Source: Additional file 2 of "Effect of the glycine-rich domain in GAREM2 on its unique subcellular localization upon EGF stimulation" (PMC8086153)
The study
GAREM1 and GAREM2 are two subtypes of an adaptor protein that acts downstream of growth factor receptors such as the EGF receptor; GAREM1 is made in most tissues, GAREM2 mainly in the brain. The authors compare where the two proteins are located in cultured cells before and after growth factor stimulation.

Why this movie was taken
It is the GAREM2 half of a pair of live recordings; Additional file 1 shows GAREM1. COS-7 cells were transfected with GAREM2 fused to GFP at its N-terminus (green) and treated with EGF (methods: 100 ng/ml after 16 h without serum). Imaging was on a laser scanning confocal microscope (FV10i-LIV). The paper does not say what the red channel shows. Single panel, with no printed clock or scale bar. The legend gives one image every 30 s for 15 min, but the file has 50 frames, so the exact timing is unsure.

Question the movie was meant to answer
Does the distribution of GFP-GAREM2 within the cell change over time after EGF is given, and if so, how and where?

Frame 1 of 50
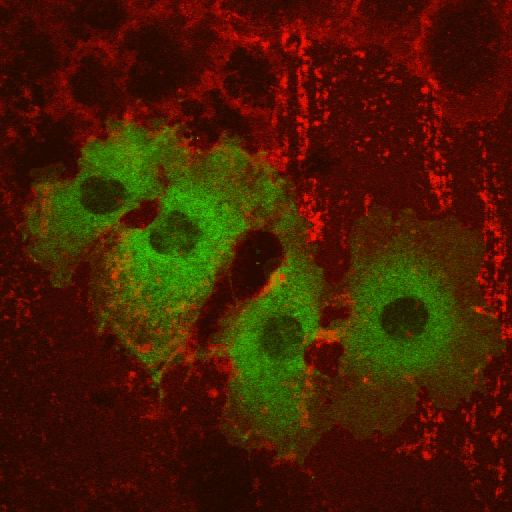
These are COS-7 cells, spread kidney-derived fibroblast-like cells, and four of them make GFP-GAREM2; untransfected neighbours surround them. GAREM proteins are adaptors without enzyme activity of their own. In other work, growth factor stimulation lets GAREM bind Grb2 through a proline-rich motif and the phosphatase SHP2 through phosphorylated tyrosines, and so tune ERK signalling (PMC6852768). EGF could therefore draw GAREM2 to the plasma membrane, to endosomes carrying internalised receptor or into the nucleus, or it could act on the existing cytoplasmic pool without moving it.

At this point GAREM2 is mainly a diffuse cytoplasmic protein. It surrounds each nucleus and fades toward the thin lamella, most clearly in the isolated cell, probably because the cytoplasm there is thinner. The nuclei of the leftmost and isolated cells hold about a third of the perinuclear signal. This fits a large fusion that lacks the nuclear localisation sequence found in GAREM1 (PMC6852768). The nuclei of the large left-hand and central cells read about half, which may be cytoplasm above or below them. No continuous GAREM2 rim marks the plasma membrane, and no clear GAREM2 vesicles stand out. The second, unidentified signal outlines untransfected cells, dots the glass and also fills cell-free areas as a haze, so part of the probe may be free in the medium. Serum starvation should leave receptor signalling low, but whether EGF is already present is unknown.

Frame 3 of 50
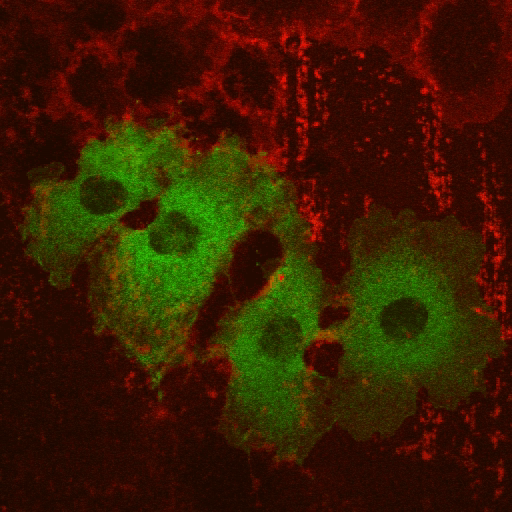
GAREM2 stays in its diffuse cytoplasmic pool over these first two intervals, about a minute or less depending on the true frame rate. In all four expressing cells it still surrounds a dimmer nucleus, with no continuous rim at the plasma membrane and no new vesicles. The perinuclear-to-lamella contrast is slightly softer in the isolated cell, but so is the nuclear outline, so a small focus change could explain this as well as protein movement.

The clearest change is outside the expressing cells: the second signal's haze over cell-free ground falls by about a quarter, while untransfected cells lose much less. A probe leaving the medium as it binds cells would do this, but so could bleaching or a focus shift. The long dark area between the large left-hand cell and the central cell excludes this haze, so it probably holds an untransfected cell rather than open medium.

The cell edges are also active. Small lobes along the free upper margin of the left-hand cells change shape, probably as actin-driven lamellipodia or ruffles. In other work EGF triggers ruffling within minutes through Rac, but cells also ruffle without it, so this does not show that EGF has arrived. GAREM2 shows no obvious enrichment in these lobes, and may simply fill them with the cytoplasm.

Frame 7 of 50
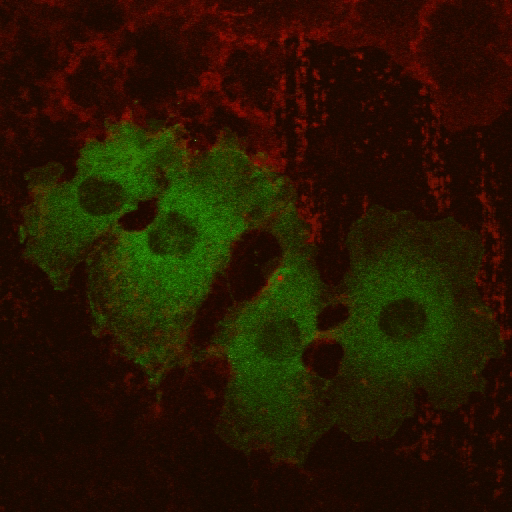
The cell margins are becoming more active, and GFP-GAREM2 now stands out in a few small places along them. At frames 5 and 6 short bright segments line the outer edge of the leftmost cell; by frame 7 the brightest has gone, and what remains is a narrow curl. A thin bright strip lines the outer lower flank of its larger neighbour. Fine segments of the isolated cell's edge are also slightly clearer.

These are probably actin-driven ruffles, as expected soon after EGF receptor activation. GAREM2 may be binding receptor complexes there, but a folded edge also stacks membrane and cytoplasm, so a freely diffusing protein would brighten too. Without a membrane or volume marker, recruitment remains a guess.

Most GAREM2 remains cytoplasmic, and the nuclei stay dim. The second signal's haze over cell-free ground keeps falling, to about half its starting level by frame 6, so untransfected cells now stand out from it. The further whole-cell dimming at frame 7 affects both signals and the untransfected cells too, so it points to imaging rather than loss of GAREM2.

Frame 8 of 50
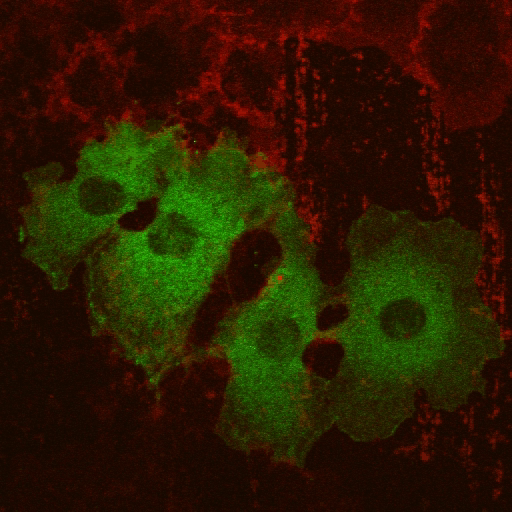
The cell margins keep remodelling, and GFP-GAREM2 still marks them only in patches. On the leftmost cell, the narrow curl at the outer edge closes into a solid bright streak within one interval, as a ruffle might when it folds back. Along the outer flank of its larger neighbour, the strip now looks like a thin, beaded line, with more bright points toward the lower tip. A small bright lobe also stands out on this cell's inner margin, facing the long dark area beside the central cell.

The beads could be GAREM2 gathered with receptor at the membrane, or small folds seen edge-on. They stay at the margin, with no clear movement inward that would suggest endocytosis.

Most GAREM2 remains around the nuclei, which stay dim, so there is no sign of nuclear entry. Cytoplasmic signal has recovered across all four expressing cells together, which supports the earlier view that the dimming was an imaging fluctuation.

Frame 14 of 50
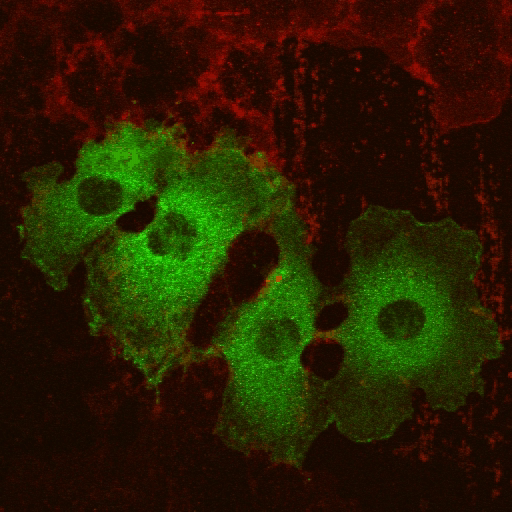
GFP-GAREM2 is becoming less uniform in the cytoplasm. Around the nuclei of the large left-hand cell and, less strongly, its central neighbour, the haze turns into fine bright grains, gradually from about frame 11; the isolated cell shows barely a trace. GAREM2 may be gathering into small assemblies or onto vesicles, perhaps endosomes carrying internalised EGF receptor. However, nuclear outlines sharpen over the same frames, as does the edge of an untransfected neighbour, so a focus shift could be revealing grains or gaps between organelles that were already there. No single grain can be followed inward from the margin, so endocytosis of GAREM2 is not shown.

The untransfected neighbours also change: a few fine second-signal puncta now appear inside them, where earlier the signal lay mainly along borders. This is what uptake of a surface-bound probe would look like, though the probe is unidentified.

At the periphery, the beaded line along the large cell's outer flank gives way to a few brighter folded lobes, consistent with continuing ruffling. The isolated cell's rim is clearer along several stretches but still discontinuous, which fits either weak membrane recruitment or sharper focus. The nuclei remain dim, giving no sign of GAREM2 entry.

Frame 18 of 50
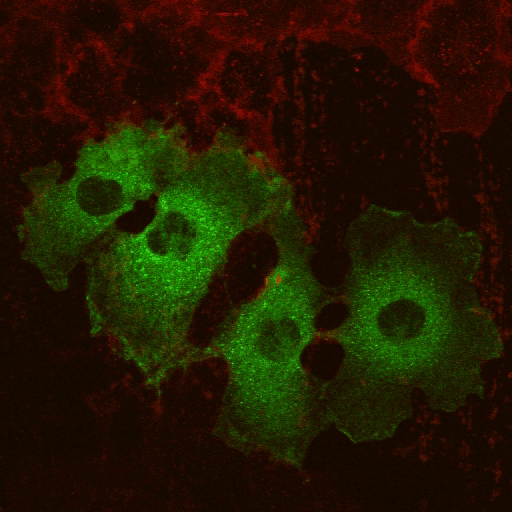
GFP-GAREM2 keeps shifting from an even cytoplasmic haze toward discrete grains. By frame 18, separate bright points surround the nuclei of the large left-hand cell and its central neighbour, and the first fine ones surround the isolated cell's nucleus. Nuclear outlines also sharpen a little in all four cells, so part of the gain may still be a focus change. The whole field dims by frame 18, which may exaggerate the contrast, but grains were already clearer before that. GAREM2 is probably clustering in complexes or on vesicles; endosomes carrying EGF receptor are one candidate, but no receptor marker tests this and no grain can be tracked from the margin.

In the isolated cell the thin lamella holds slightly less GAREM2 relative to the perinuclear cytoplasm than at frame 14, which could mean protein leaving the lamella or a focal plane moving up from the glass.

The large cell's outer-flank lobes and the isolated cell's rim still carry only short GAREM2-bright segments. An untransfected neighbour also reshapes its free edge from rounded to angular, so edge remodelling here does not require GFP-GAREM2. The nuclei stay dim.

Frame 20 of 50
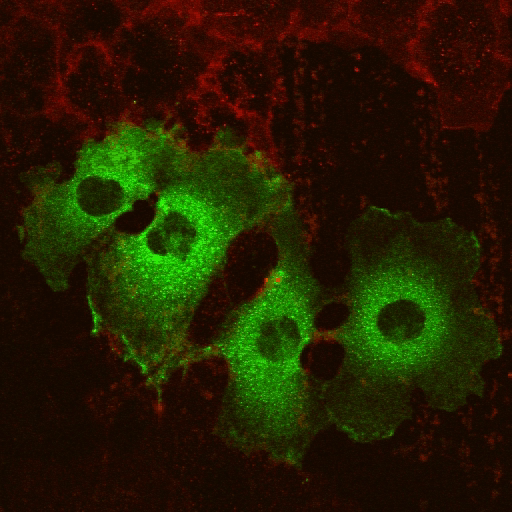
The large left-hand cell is folding or pulling in its outer flank, and GFP-GAREM2 is concentrated in what remains. At frame 18 the upper lobe there was a small open flap with a faint interior. It narrows at frame 19 and is a thin, bright streak by frame 20, and a second streak sharpens further along the same flank. A ruffle collapsing onto itself would stack cytoplasm and membrane in this way, so the brightening need not mean that GAREM2 is binding receptor there. The leftmost cell's edge spot fades meanwhile, so these enrichments seem short-lived and local.

The whole field brightens again, but unevenly. The perinuclear cytoplasm recovers while the upper lamellae of the isolated and large left-hand cells stay thinner in GAREM2: in the isolated cell the lamella falls from about 26% to 21% of the perinuclear level within two intervals. GAREM2 may be gathering centrally or the lamellae may be thinning, but nuclear outlines sharpen again, so a focal plane moving up is just as likely.

The perinuclear grains persist through the recovery, which argues that the dimming at frame 18 did not create them, but they gain no contrast over these two intervals. They stay around dim nuclei, with no visible inward flow from the margin and no continuous GAREM2 rim.

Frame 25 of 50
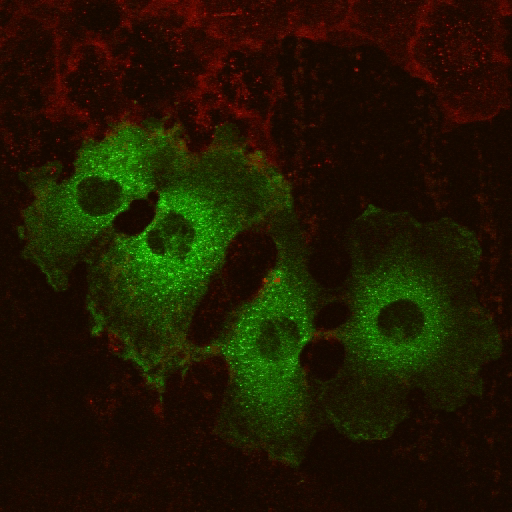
GFP-GAREM2 continues to resolve from haze into separate points. In the central cell and the large left-hand cell, the grains become coarser and stand further apart, gradually over frames 21 to 24. Finer points also become clearer around the isolated cell's nucleus. The nuclear outlines stay about equally sharp, so clustering or loading onto vesicles now looks more likely than refocusing, although diffuse protein remains between the grains. The whole-field dimming at frame 25 comes after this gain. No receptor or endosome marker identifies the grains, and none can be followed in from the margin.

The marginal enrichments do not build up in step. On the large cell's outer flank, the bright streak broadens into a looser, dimmer lobe by frame 23, and the isolated cell's rim segments weaken, beyond the general dimming at the end. This fits passing ruffles better than stable membrane recruitment. The nuclei remain dim, so GAREM2's redistribution is still within the cytoplasm.

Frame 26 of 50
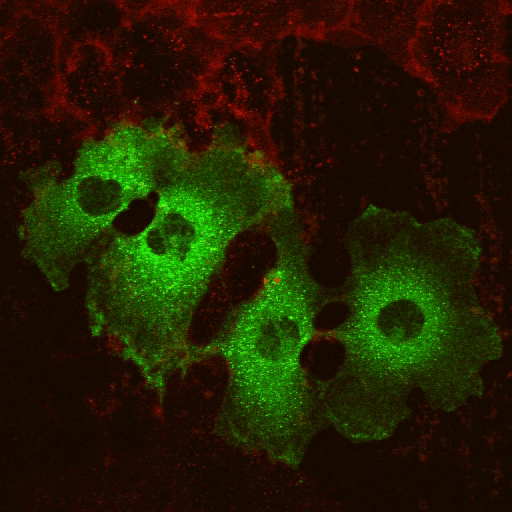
GFP-GAREM2 holds the distribution it had reached, and no new redistribution is visible over this single interval. The perinuclear cytoplasm brightens in all four expressing cells, but so do the lamellae and the second signal in untransfected neighbours, so this is recovery from the dim frame 25 rather than new GAREM2 gathering around the nuclei.

The grains persist around the nuclei of the large left-hand and central cells and, more finely, in the isolated cell, over a substantial diffuse pool. About half of the detected points can be matched to a point in the same place in the previous frame, far more than the one in fifteen or so expected by chance. Many grains are therefore real structures that stay put for at least one interval, as assemblies or slowly moving vesicles would. The rest may move, leave the focal plane or be too close to image noise to follow.

The large cell's outer-flank lobes keep nearly the same shape, so ruffling there is slow for now, and no continuous GAREM2 rim forms. The nuclei remain dim relative to the cytoplasm, giving no sign of entry.

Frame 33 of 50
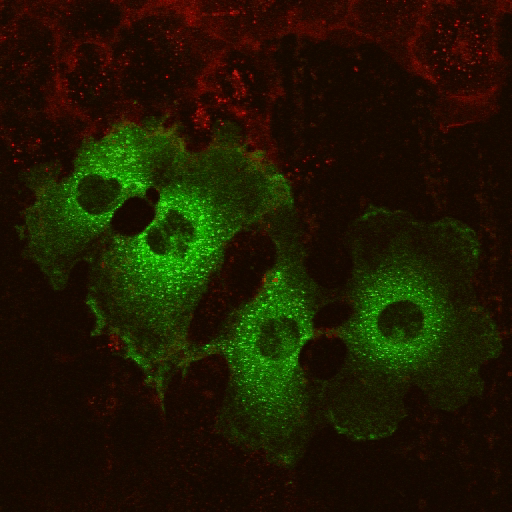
GFP-GAREM2 keeps separating into perinuclear grains, while the thin lamellae change little relative to the cell centre. In the large left-hand and central cells, points are crisper and more numerous from about frame 29 onward, and the isolated cell now has a distinct ring of them. This fits continued clustering or loading onto vesicles. However, several nuclear outlines sharpen too, so a small focus shift probably adds to it. The dimming at frame 33 exaggerates the contrast but comes after the gain.

In untransfected neighbours, second-signal puncta have become bright and numerous around the cell centres, and in two cells they begin to gather into clusters. If the probe marks surface receptor or ligand, those cells are taking it in over the same period as GAREM2 becomes granular.

At the large cell's outer flank, the loose lobe tightens by about frame 29 into a narrow GAREM2-bright band that lasts to frame 33. The isolated cell's lower lobe and upper margin also regain thin rim segments. Renewed ruffling could explain both, with GAREM2 binding to membrane receptors possible but untested. An untransfected cell also pushes a new thin flange beyond its old edge, so remodelling is not confined to expressing cells. The nuclei remain dim, and no grains can be followed inward.

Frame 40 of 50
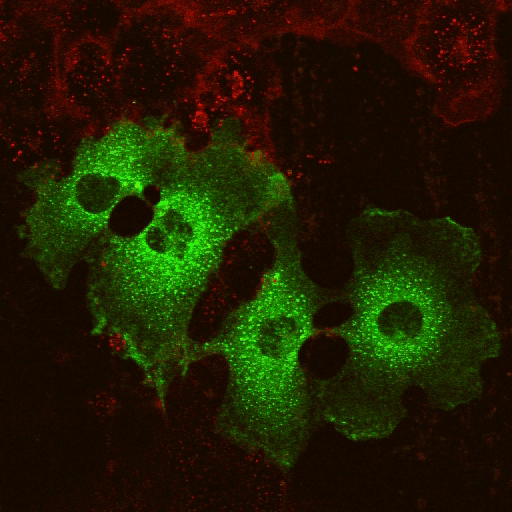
GFP-GAREM2's shift into perinuclear grains continues in every expressing cell, over a persistent diffuse pool. The large left-hand and central cells go on gaining points at about their earlier pace, while the isolated cell gains fastest: its ring holds brighter, better-separated points and its grain contrast now matches theirs, beyond the general brightening after the dim frame 33. That this cell started late but reached the same state suggests a shared clustering or vesicle-loading process, with the timing varying from cell to cell. Still, the grains' identity is untested, and none can be followed in from the margin.

The margins keep turning over independently. The narrow band on the large cell's outer flank loosens into a dimmer, ragged lobe by about frame 37, while the isolated cell's upper margin sharpens into two thin arcs and its lower lobe's rim weakens. Such short-lived, shifting segments fit ruffling better than sustained receptor recruitment. An untransfected cell's pointed edge also rounds up.

The leftmost and isolated nuclei remain dim. Signal over the central nucleus rises to about four fifths of the surrounding cytoplasm, and brighter strands divide the large cell's nucleus into lobes. Both are probably cytoplasm lying over the nucleus or in its folds, because the other two nuclei do not change.

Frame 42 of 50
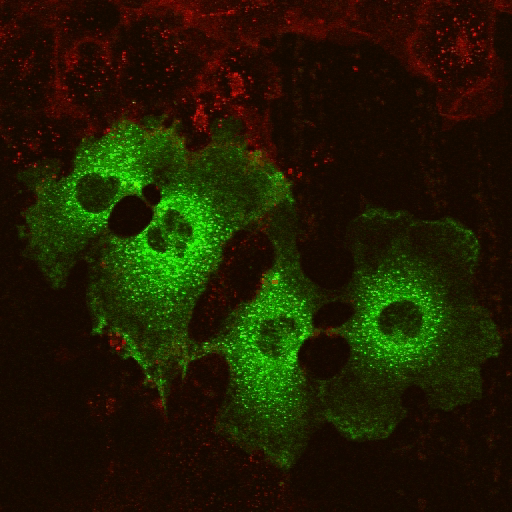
GFP-GAREM2's perinuclear pattern changes little in two intervals, although grain contrast still edges up in the isolated cell, so the process is slow rather than finished. Grains stay dense over a diffuse pool in the large left-hand and central cells, and the isolated cell's ring does not widen. More than half of the points at frame 42 lie where a point lay at frame 40. Many grains are thus stable in place for at least a minute or so, which fits held assemblies or slow vesicles better than fast transport, although GAREM2 may exchange on and off them unseen.

The cell edges change faster. On the isolated cell, the arc at the upper corner first lengthens along the margin, then both upper arcs become dimmer and more ragged, while the lower lobe's rim stays patchy. The broad bright patch at the large cell's upper tip also shrinks toward its edge. In an untransfected neighbour, the oblique fold inside its rounded edge sharpens into a thin line. These reversals within two intervals support passing ruffles carrying GAREM2, although brief receptor binding within them remains possible. The leftmost and isolated nuclei stay dim, with no sign of GAREM2 entry.

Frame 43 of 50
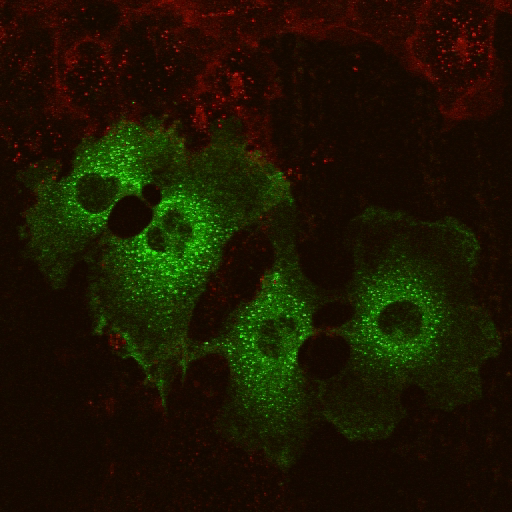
GFP-GAREM2 keeps the distribution it had reached: perinuclear grains over a diffuse cytoplasmic pool, around dim nuclei. The grains stand further apart in the large left-hand and central cells, but all four expressing cells and much of the background dim together. This resembles the brief dips at frames 7, 18, 25 and 33, so lost haze, rather than a new round of clustering, probably explains the contrast. The points survive the dip in the same perinuclear zones, which supports real local concentrations of GAREM2, on vesicles or in protein assemblies.

The isolated cell's two upper arcs soften further, and the patches along its lower lobe become less distinct. Dimming contributes, but the weakening began before it, as expected of passing ruffles. The large cell's outer-flank strip keeps its outline. An untransfected neighbour loses much of its oblique fold while its lower edge brightens, so edge remodelling continues without GFP-GAREM2. No continuous membrane rim forms.

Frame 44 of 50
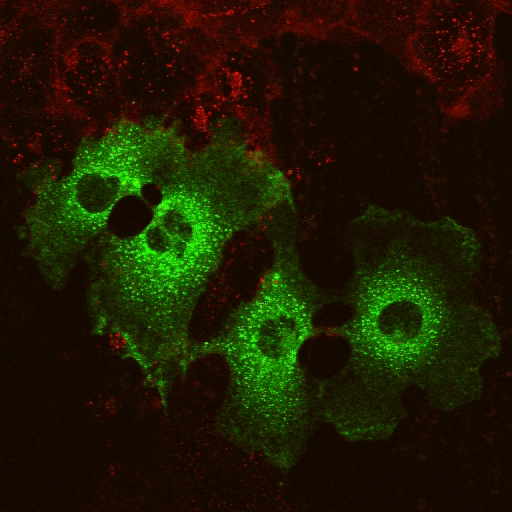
GFP-GAREM2 keeps its perinuclear grains over a diffuse cytoplasmic pool. The haze between grains returns in all four expressing cells within one interval, so the points look more crowded than at frame 43. This supports the reading that the wider spacing there came from a brief signal dip, not from new clustering. Grain contrast nonetheless settles slightly above its level before the dip, so the slow gain goes on. Many points sit where they did before and during the dip. The perinuclear gain is largest where GAREM2 was already most abundant, as expected from recovery, so it is not evidence of inward transport. The strands across the large cell's nucleus brighten with the surrounding cytoplasm, which fits cytoplasm in nuclear folds, while the nuclear lobes stay dim.

The isolated cell's margin does change locally. Its lower lobe regains a thin GAREM2-bright band running parallel to the edge, and the arc at its upper corner is crisper. General brightening contributes, but the band's sharper form suggests a ruffle re-forming. Brief receptor binding there remains possible, though no continuous rim develops.

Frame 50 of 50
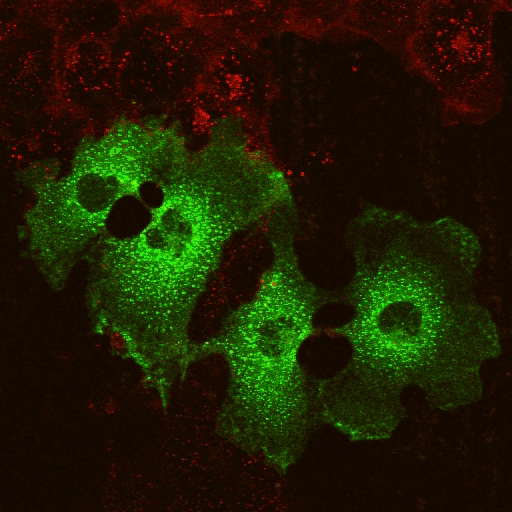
GFP-GAREM2's shift from haze to grains continues but is now slowing. The large left-hand and isolated cells still add points within the zones they already occupied, without a clear spread outward, while the central cell's grain contrast is nearly level from frame 44. Most points hold their place from one frame to the next, so clusters or slow vesicles, rather than a stream of transported carriers, probably make up the pattern. In other work GAREM2 alone is spread through the cytosol of COS-7 cells but joins the endocytic scaffold intersectin-2 on vesicles when both are expressed (PMC6852768), which makes endosomes a reasonable candidate.

Grains and haze now cover most of the central cell's nucleus, the end of a rise that has been under way for many frames. Cytoplasm above or below it is likelier than entry, because the leftmost and isolated nuclei stay at about a third of the perinuclear level.

The margins still turn over: the isolated cell's lower band gives way to a short bright edge segment, and the central cell's lower tip gains a bright rim, as in ruffling.

Overall, GAREM2 redistributes within the cytoplasm, without a lasting membrane rim or clear nuclear accumulation. Without an unstimulated control or receptor marker, neither EGF dependence nor endosomal identity is shown.

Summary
GAREM2 is an adaptor without enzyme activity; in other work, GAREM proteins link activated growth factor receptors to Grb2, SHP2 and ERK signalling (PMC6852768). Elapsed times are uncertain: the first figure assumes 30 s intervals, the second a 15 min movie.

At frame 1, GFP-GAREM2 forms a smooth cytoplasmic pool in four COS-7 cells, with dimmer nuclei. By frame 14 (6.5 or 4 min) it is finely grained in the large left-hand and central cells, partly through sharper focus. Between frames 14 and 20 the isolated cell's lamella drops from about 28% to 21% of its perinuclear level, again as focus sharpens. By frame 25 (12 or 7 min) separate points surround the nuclei; by frame 40 (19.5 or 12 min) the isolated cell has caught up. Grains keep accumulating to about frame 48, in the same zones, and most hold their place between frames. Clustering or loading onto slow vesicles is likely.

GAREM2-bright edge segments come and go, probably in ruffles. Untransfected cells also remodel their edges, and their second signal becomes increasingly punctate.

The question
Partly. GFP-GAREM2's distribution does change: a diffuse cytoplasmic pool becomes many puncta, densest around the nuclei. Frames 1, 14, 25, 40 and 50 show the progression. All four cells follow it, and grain contrast rises about 1.7- to 2.4-fold. Focus and brightness fluctuate and focus may add to the gain, but it outlasts every brightness dip. Short edge segments brighten, as at frames 14 and 42, but no continuous membrane rim forms. The leftmost and isolated nuclei stay at about 30 to 40% of the perinuclear level, so nuclear accumulation is not supported. Signal rises over the other two nuclei, until the central one nearly matches its surroundings, probably from cytoplasm above or below.

The companion GAREM1 movie looks different: bright patches and ridges at edges and across the cell are present from its first frame and persist, with little haze-to-grain change.

The movie does not show that EGF causes the change, because the time of addition is unmarked and no unstimulated cells are shown. It does not identify the puncta.

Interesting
1. The second signal's haze over cell-free ground falls by about half within eight intervals. Its pattern in untransfected cells then shifts from borders to internal puncta, first seen near frame 14 and clear by frame 25. The GAREM1 movie shows the same rise in puncta, so GAREM2 is not needed. Labelled EGF leaving the medium and being endocytosed would fit, but bleaching or focus could also clear the haze. The shift is clear; its meaning is a guess. Identify the probe, then repeat with a dynamin inhibitor and Rab5 or EEA1 markers.

2. Second-signal puncta are not evident in expressing cells, in either movie. Strong GFP in a compressed two-colour video could hide them, so neither reduced uptake nor separation from GAREM2 grains can be concluded. Compare separate raw channels across expression levels, with GFP alone as a control, and test colocalisation with receptor, intersectin-2 and endosome markers.

3. Small irregular gaps between expressing cells double in area or more and become smoother, and a tiny second gap separates beside the left-hand nuclei by about frame 29. Contractile edges pulling between adhesions could do this. The change is clear, the mechanism moderately likely; vacuoles are an alternative for the smallest gap. The long dark area beside the central cell differs: it excludes the early haze and later shows second-signal puncta, so it probably holds an untransfected cell. Test with a myosin II inhibitor, an actin marker and z-stacks.

